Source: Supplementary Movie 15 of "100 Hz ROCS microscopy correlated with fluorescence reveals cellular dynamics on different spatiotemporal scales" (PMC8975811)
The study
The authors develop rotating coherent scattering (ROCS) microscopy, a label-free laser-scattering method with about 160 nm resolution and 10 ms exposures, and use it on several kinds of living cells.

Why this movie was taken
It belongs to an experiment in which Latrunculin A, a drug that blocks actin polymerization, was added to the medium of cultured mouse J774 macrophages (about 0.4 nM, dissolved in DMSO). Illumination is evanescent, so mainly the outer cell layer within 0.2–0.3 µm of the coverslip is seen. Colour is false: black is little scattered light, yellow-white is strong scattering. It is not a fluorescent marker; vesicles scatter strongly, flat uniform membrane hardly at all. The thin projections around the cell edge are filopodia. Single panel. Acquired at 100 Hz; the printed clock runs from 5.00 to 16.96 s over 300 frames, about 0.04 s per frame. The supplement says 6–13 s after drug injection, so the exact clock zero is unsure. No scale bar.

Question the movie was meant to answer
Does the cell, including its filopodia and cortex, change after Latrunculin A is added, and if so when, where and how fast?

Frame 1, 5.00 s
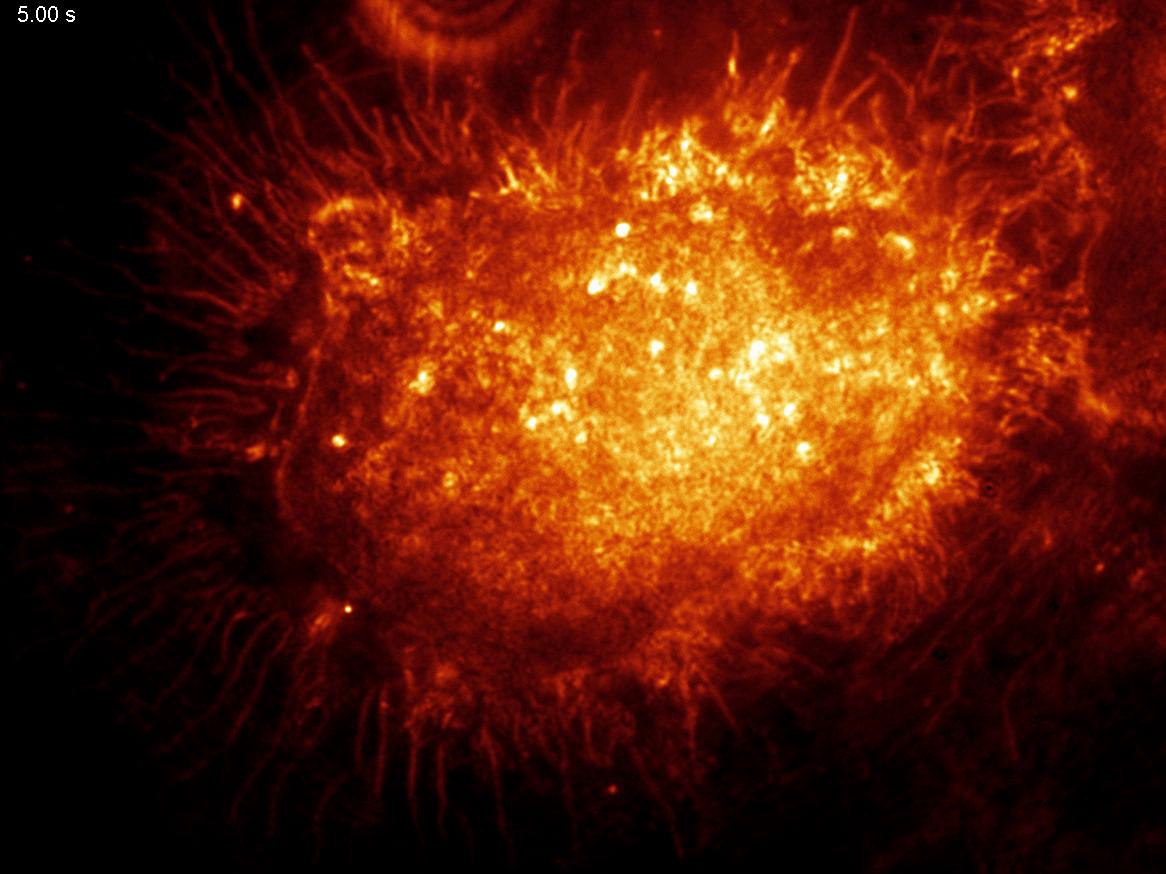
This is a J774 macrophage gripping the coverslip, seen through the thin layer of membrane, cortex and nearby cytoplasm next to the glass. Its shape depends on actin: a cross-linked cortical mesh supports the membrane, and parallel bundles fill the filopodia with which macrophages probe and capture. From other work, filopodia persist by adding actin monomers at their tips while the bundle flows rearward and is taken apart at its base. Latrunculin A binds monomers and starves that assembly, so filaments shrink as fast as their own turnover allows. The stated 0.4 nM is far below the sub-micromolar affinity usually reported for actin, so a weak or slow effect would not be surprising.

At 5.00 s the cell looks well spread and structurally intact. Long, slender, separate filopodia still fan out from much of its margin, and on one flank the cell meets a neighbour through a tangle of processes. Brightly scattering, crumpled patches just inside parts of the edge are probably ruffles or dense short protrusions. Compact bright bodies under the cell body are probably endosomes or lysosomes, lying in a finely granular layer of cortex and cytoplasm. No collapse or blebbing is evident, but one frame cannot show whether the actin is still turning over, or whether the drug has arrived.

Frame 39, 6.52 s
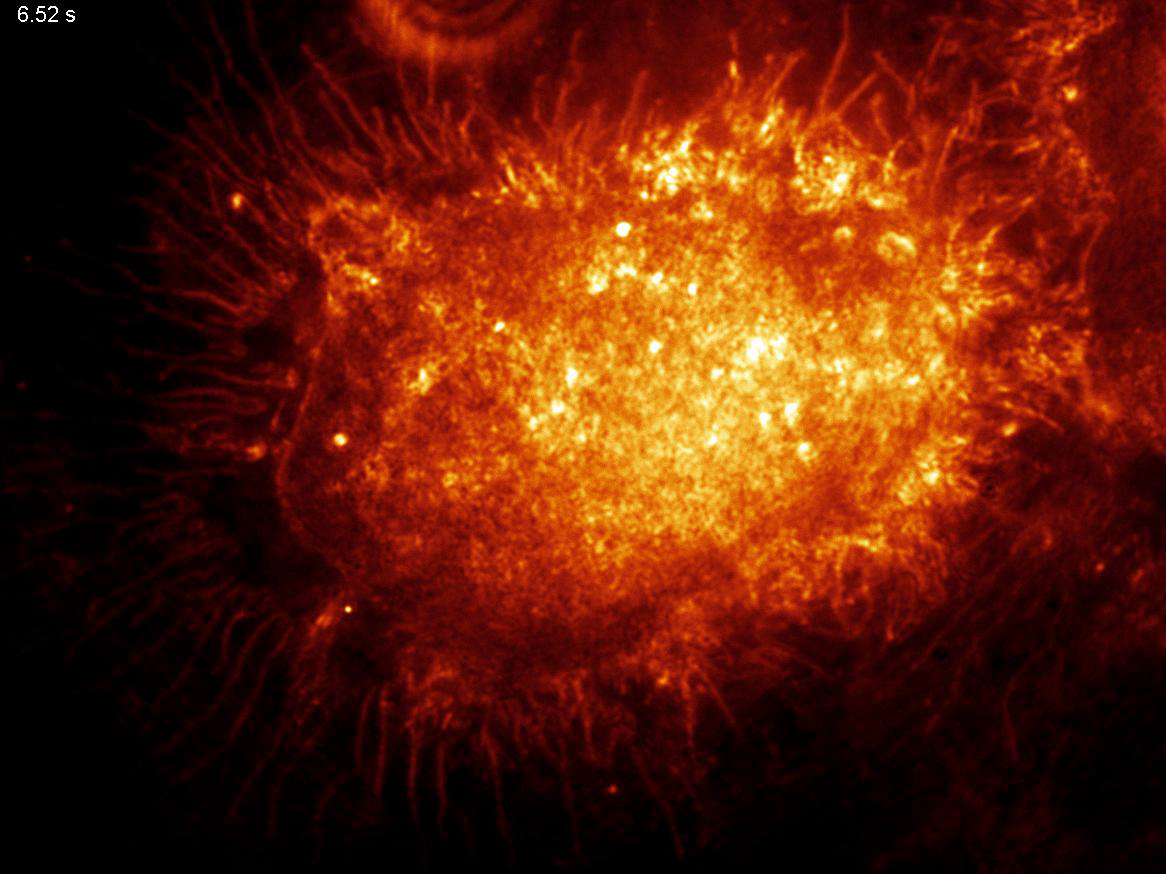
The macrophage's actin scaffold is still holding, with no clear drug effect over these 1.5 s. Along the free margin, the long filopodia keep their lengths, roots and curves almost exactly, so their bundles have neither collapsed nor visibly shortened. This is a weak test, though: filopodia typically grow or shrink by only about 0.1 µm per second or less, so a block in assembly could hardly show yet.

The restless part is the flank facing the neighbour and the adjoining ruffled margin. There, short processes sway and regroup from one moment to the next. A compact spot among them, faint at first, brightens from about 5.9 s while staying in one place, possibly an attached process tip or crossing point that moves up and down near the glass. Bending by thermal forces and membrane or cortical motion could explain this without new actin assembly.

Most bright bodies under the cell shift only slightly, as expected for vesicles still confined by cytoskeleton. One near the ruffled edge now looks broader and more ring-like, perhaps a vesicle that turned or changed height.

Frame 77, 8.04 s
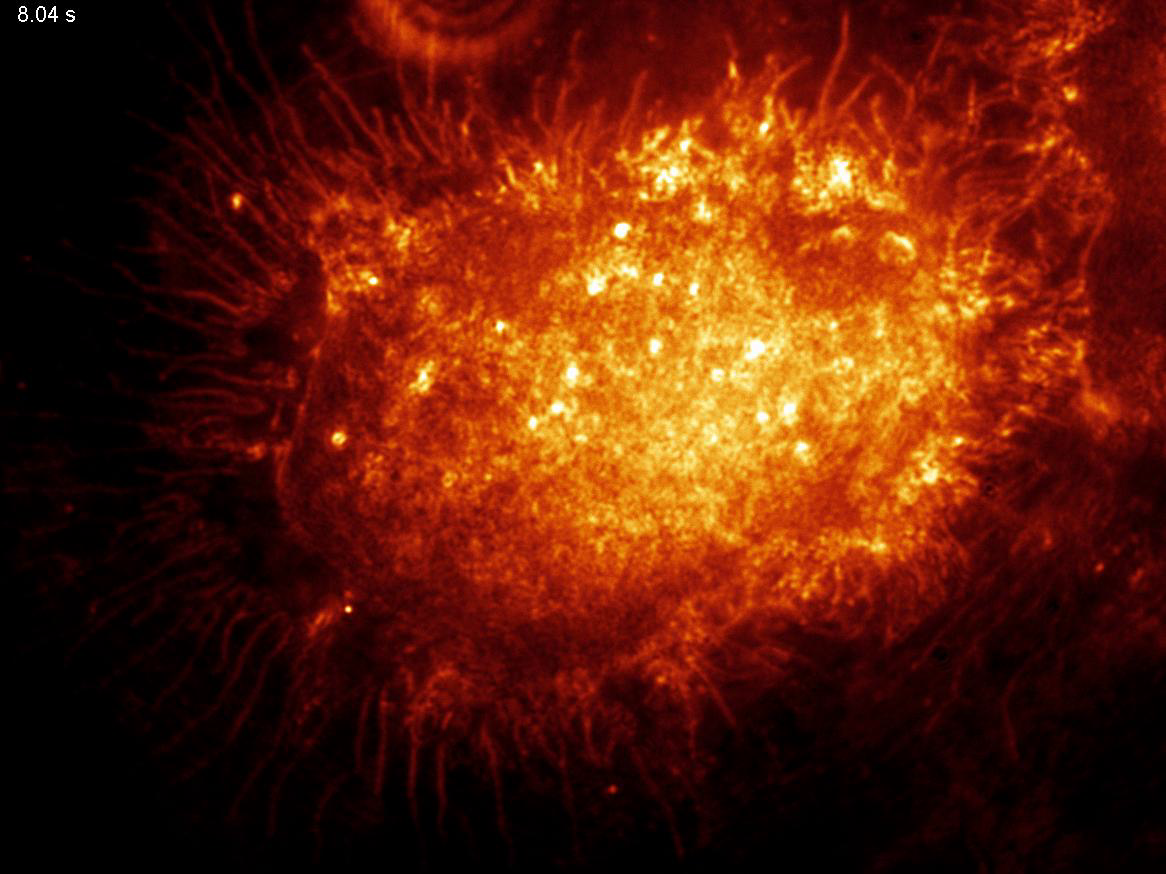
The macrophage's actin scaffold is still holding about 3 s into the record, and Latrunculin A has had no clear effect. Filopodia on the free margin keep their roots, lengths and curves, so their bundles have not measurably shortened, though this interval is still short for filopodial turnover.

Toward the neighbour, short processes keep bending and regrouping without a net advance or retreat. The bright spot among them dims near 6.6 s but flares again in the same place, most strongly at about 7.2 s and again near 7.5 and 8.0 s. That flicker favours an attached tip or crossing point bobbing near the glass over a newly built structure or a process sweeping past.

Beneath the cell body, a tight group of bright bodies, probably endosomes or lysosomes, thins to one prominent spot, mostly between about 7.0 and 7.3 s. Its members probably moved apart or rose out of the thin illuminated layer; fusion is not excluded. Neighbouring vesicles barely move, so the cytoplasm has not generally loosened. The ring-like body alternates between rounder and crescent forms, supporting small tilts or height changes rather than growth.

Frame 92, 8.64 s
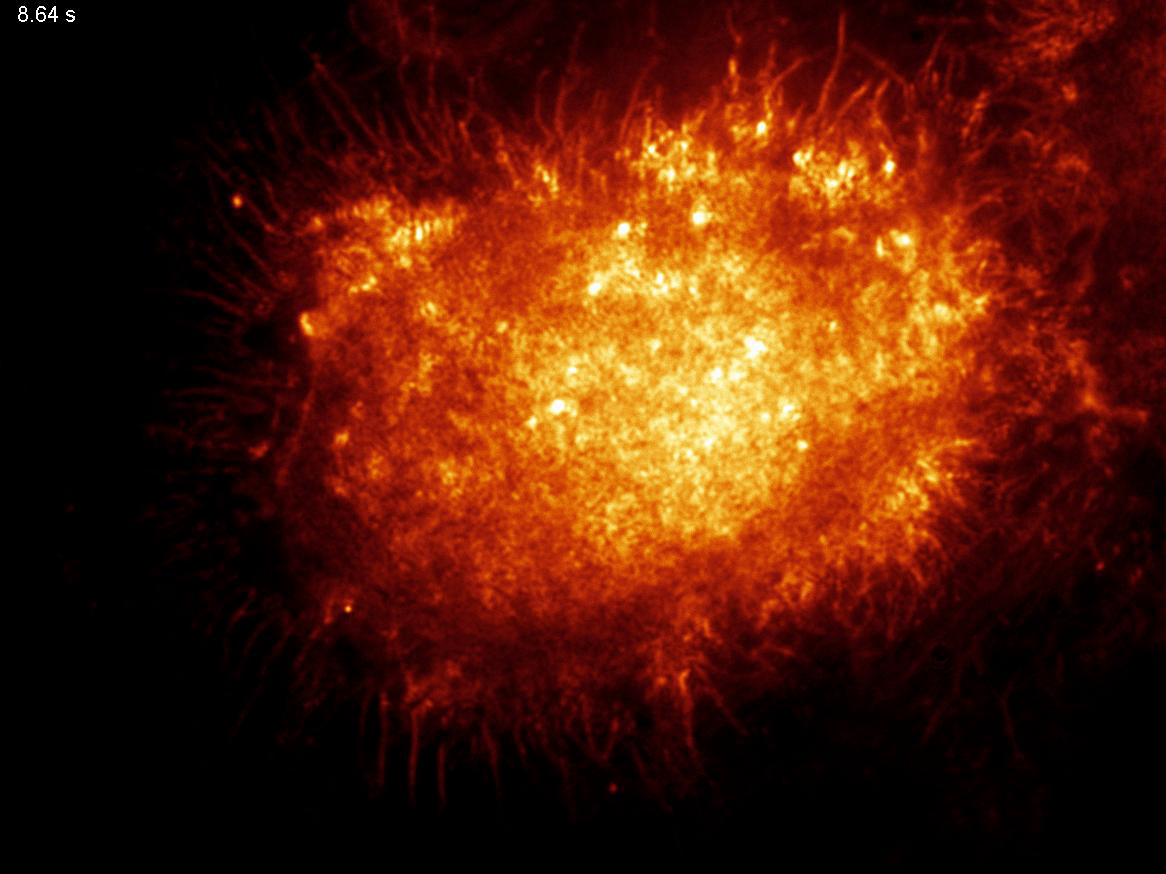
The macrophage's outer layer changes abruptly between about 8.5 and 8.64 s, after staying almost steady until a slight brightening of the free-margin filopodia from about 8.28 s. Ruffled membrane at one shoulder of the free edge, whose rim had begun to brighten, now forms a ridged, strongly scattering band, and a bright knob appears beside it. This suggests membrane folding or moving closer to the glass. The tangle facing the neighbour is also rearranged and dimmer.

Filopodia along the free margin lose more than half their signal. Their tips dim first, about half gone by 8.56–8.6 s, and the parts nearer the cell lag, while what remains visible keeps its place. Losing micrometres of bundle within about 0.1 s is far too fast for monomer starvation. Stationary specks between the filopodia also dim, and an out-of-focus object beyond the upper margin loses about two thirds of its signal, so much of the fading probably reflects less illumination or scattering contrast there, perhaps with filopodia lifting as well. The steady specks argue against the cell sliding sideways, though several vesicles dim or vanish.

Such a near-synchronous change, reaching the neighbour too, fits fluid or medium disturbance from the injection, or a focus or illumination shift. A gap in the recording is not the explanation, since the fading proceeds step by step. It does not yet establish a Latrunculin effect.

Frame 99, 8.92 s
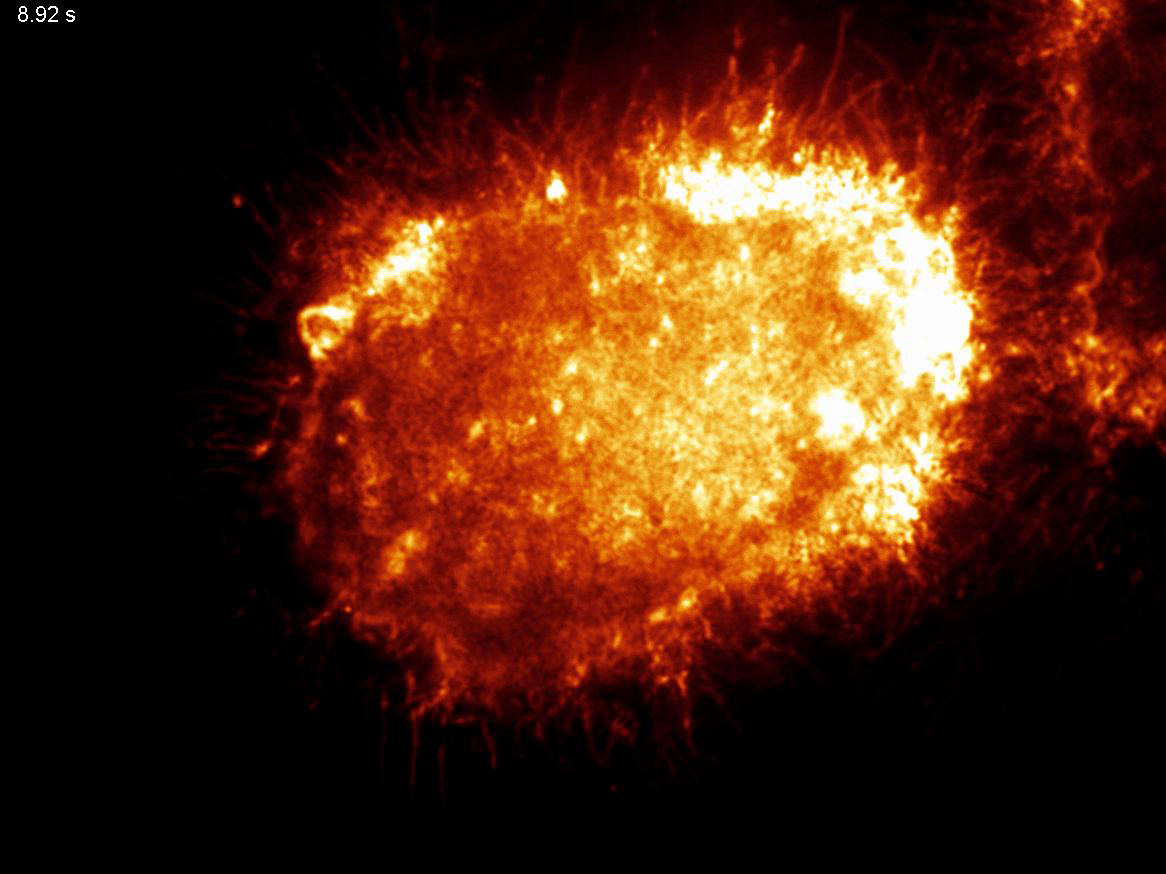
The macrophage is now reorganising its periphery, mainly on the side facing the neighbour. Between 8.64 and 8.92 s, separate foci there strengthen frame by frame and merge into a thick, strongly scattering arc running onto the adjoining margin. A second patch appears inside this flank at about 8.8 s. The likely event is local crumpling or compaction of membrane and cortex, or their movement closer to the glass, perhaps as tension is redistributed and the edge draws in slightly.

This gradual, patchy gain makes a uniform illumination shift an incomplete explanation. The neighbour's edge also brightens across a darkening, more open contact zone, so both cells probably feel the same disturbance.

At the opposite shoulder, the knob opens into a loop, probably a membrane fold. Filopodia fade further, but stationary specks between them dim too, so the fading does not by itself report bundle loss; some upper and lower shafts keep their positions. By this clock, simple monomer starvation still seems too slow; Latrunculin-triggered cortical failure or injection flow remains possible.

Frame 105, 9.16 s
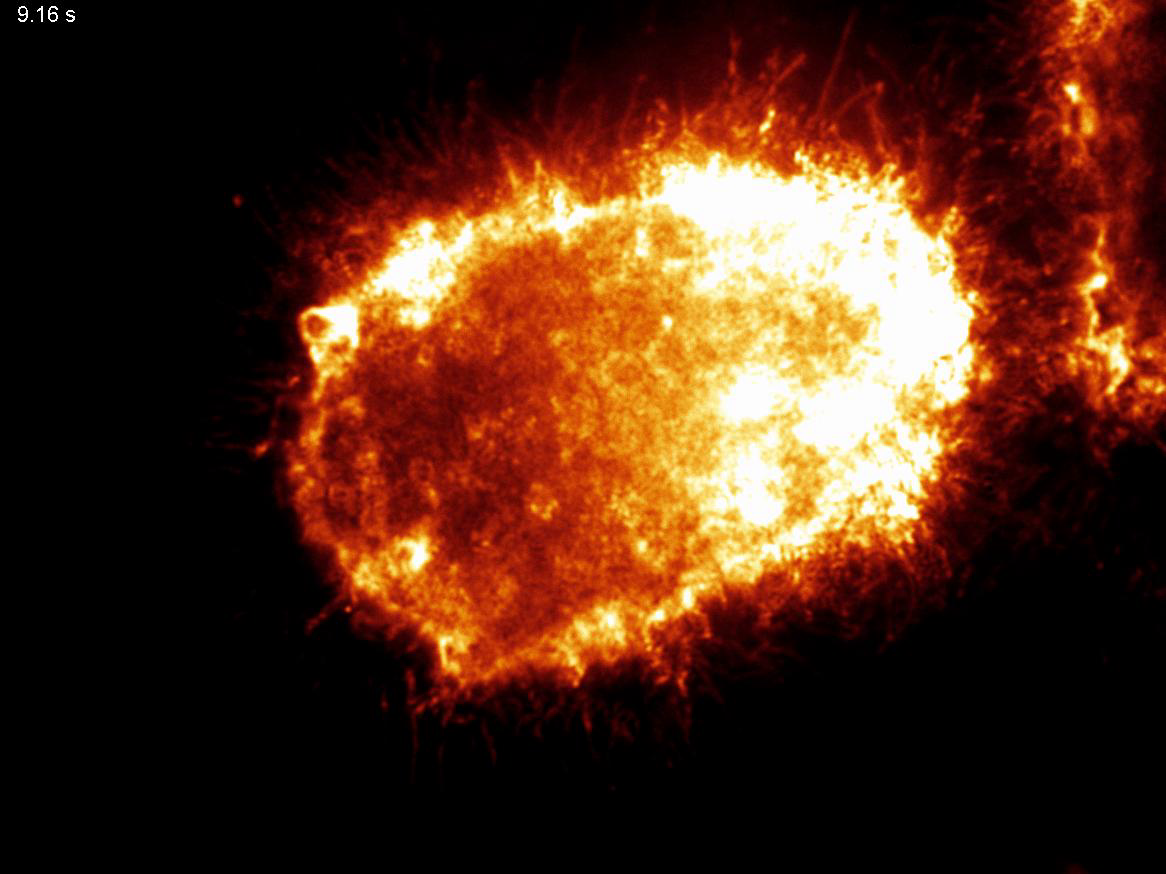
The macrophage's disturbance now involves its whole adherent face. Facing the neighbour, strong scattering spreads inward from the arc, and from about 9.04 s separate islands brighten under the cell body and begin to join. The other margins gain an almost continuous bright rim, while the basal area on the far side darkens and many of its small vesicles lose contrast. Probably the membrane and cortex are changing height or folding, with some regions pressed toward the glass and others lifted from it. Because scattered light interferes, brightness alone cannot give the direction of movement.

The outline barely shrinks, so this is not yet wholesale retraction. Filopodia along the upper margin keep their roots and shafts, while those below and at the free end are fainter. Spread over much of the cell within 0.24 s suggests mechanical or pressure-driven deformation more than filament loss. The neighbour's edge also sharpens into bright folds, as expected of anything arriving through the shared medium, whether flow or drug, so it does not separate the two.

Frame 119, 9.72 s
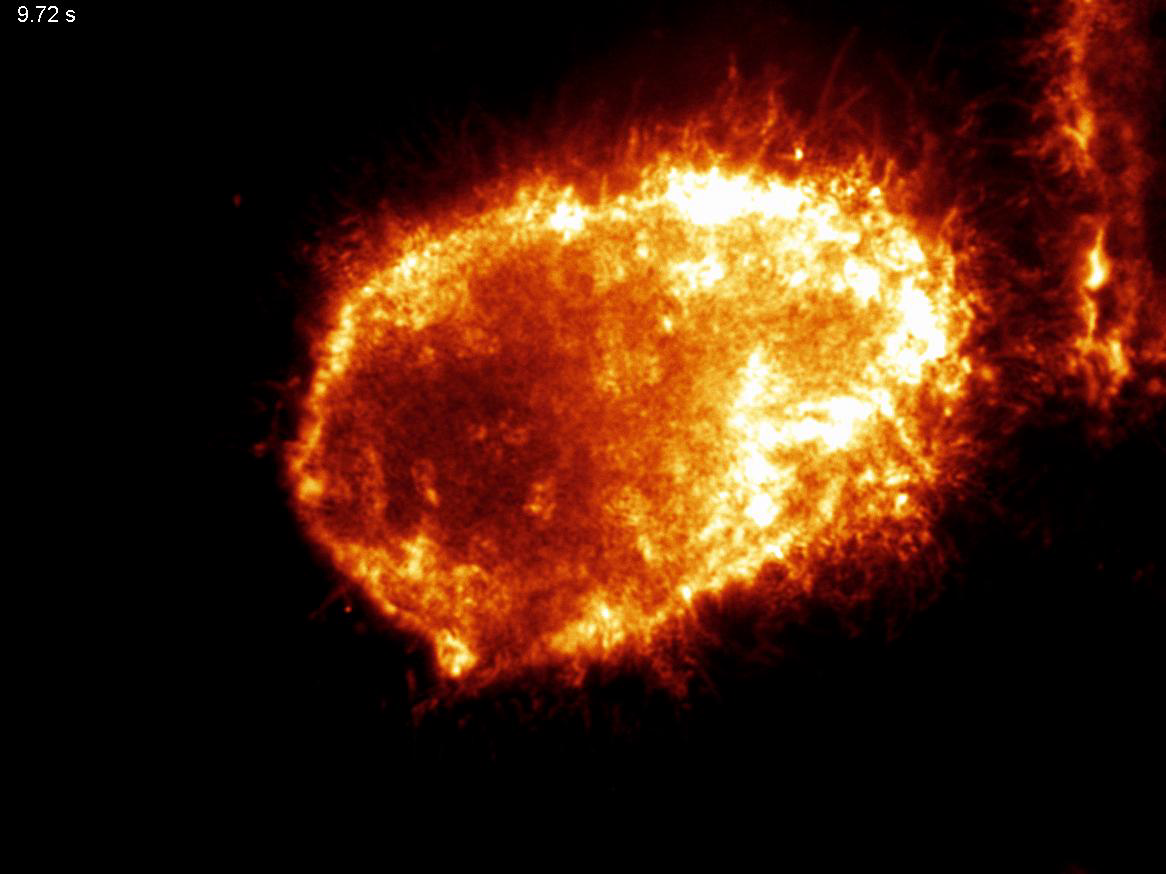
The macrophage's disturbance passes its peak, and its periphery smooths without returning to the earlier state. Strong scattering facing the neighbour levels off by about 9.25 s, slightly later under the adjoining cell body, then breaks into patches. Rounded, ring-like outlines emerge there, perhaps folds, small blebs or vesicles, though interference can also produce rings. Fading is concentrated on this flank, so uniform dimming cannot explain it; the membrane and cortex are probably relaxing or changing height again.

At the opposite shoulder, the looped fold shrinks after about 9.36 s and by 9.64 s has merged into a smooth rim. Its membrane was probably drawn flat by rising tension or slight swelling. The basal area behind it stays dark, so part of the deformation persists.

Filopodia fade further along the lower and free margins, but some long upper shafts remain in place, so loss is not wholesale. Stationary specks on the faded side dim as well, so shafts there may be present but undetected. The neighbour's folds also simplify, which fits a passing flow or a drug reaching both cells.

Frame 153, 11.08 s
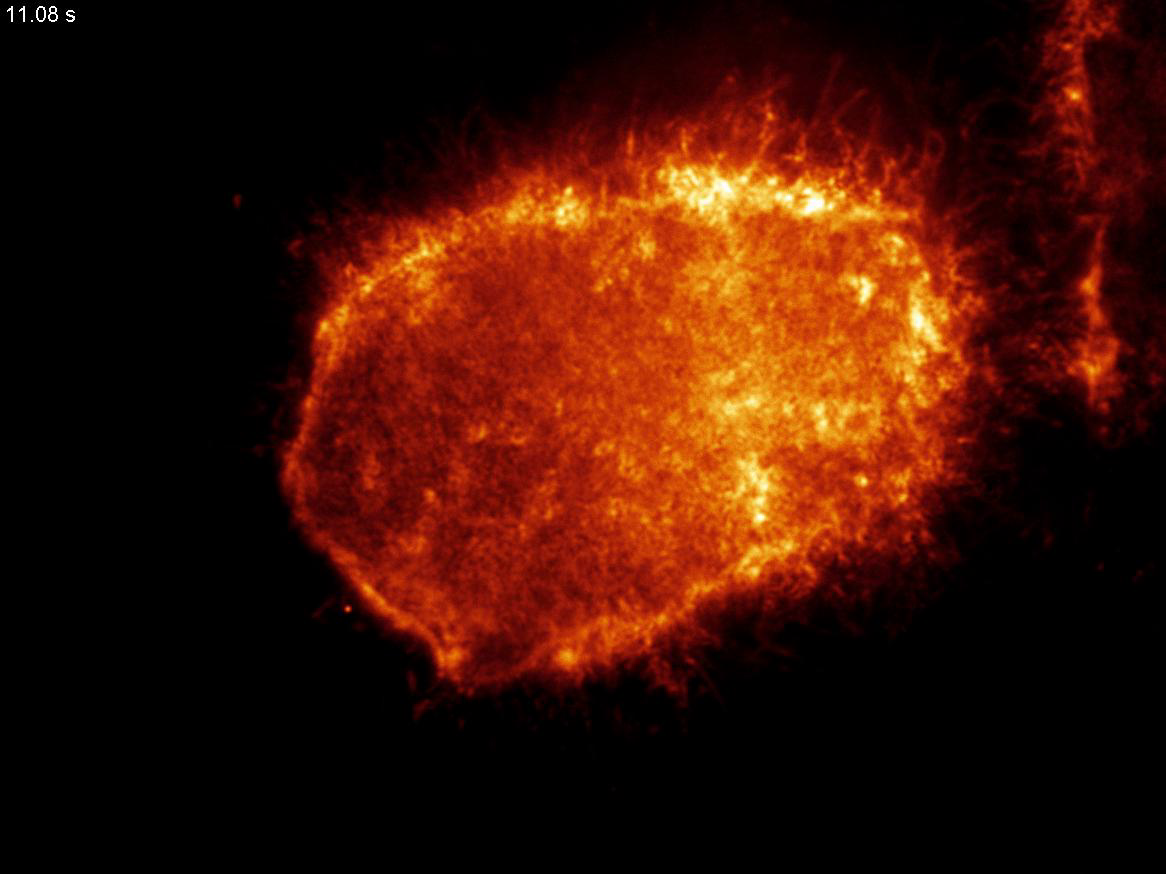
The macrophage's adherent face is relaxing into a smoother, more even layer rather than recovering its earlier texture. The dense patches facing the neighbour break up and fade gradually over this 1.4 s, far more slowly than they formed, while the dark basal area opposite becomes slightly brighter and less sharply bounded. A stationary speck beside the lower margin brightens over the same time, so further overall dimming cannot explain this. Membrane folds are probably flattening as pressure and membrane-to-glass distance even out, like a viscoelastic cortex settling after a push. Loss of fine cortical structure would look similar.

The rim thins to a smooth contour along the free edge, and a straight inner edge emerges at the upper shoulder toward the neighbour, consistent with taut membrane. The lower corner stays anchored and the outline barely changes, so adhesion persists.

Several vesicles keep their places but lose contrast. Many upper processes remain, some now curved, whereas filopodia along the free margin stay undetectable. Specks among them also remain far dimmer than before the event, so this absence cannot yet be read as loss of bundles.

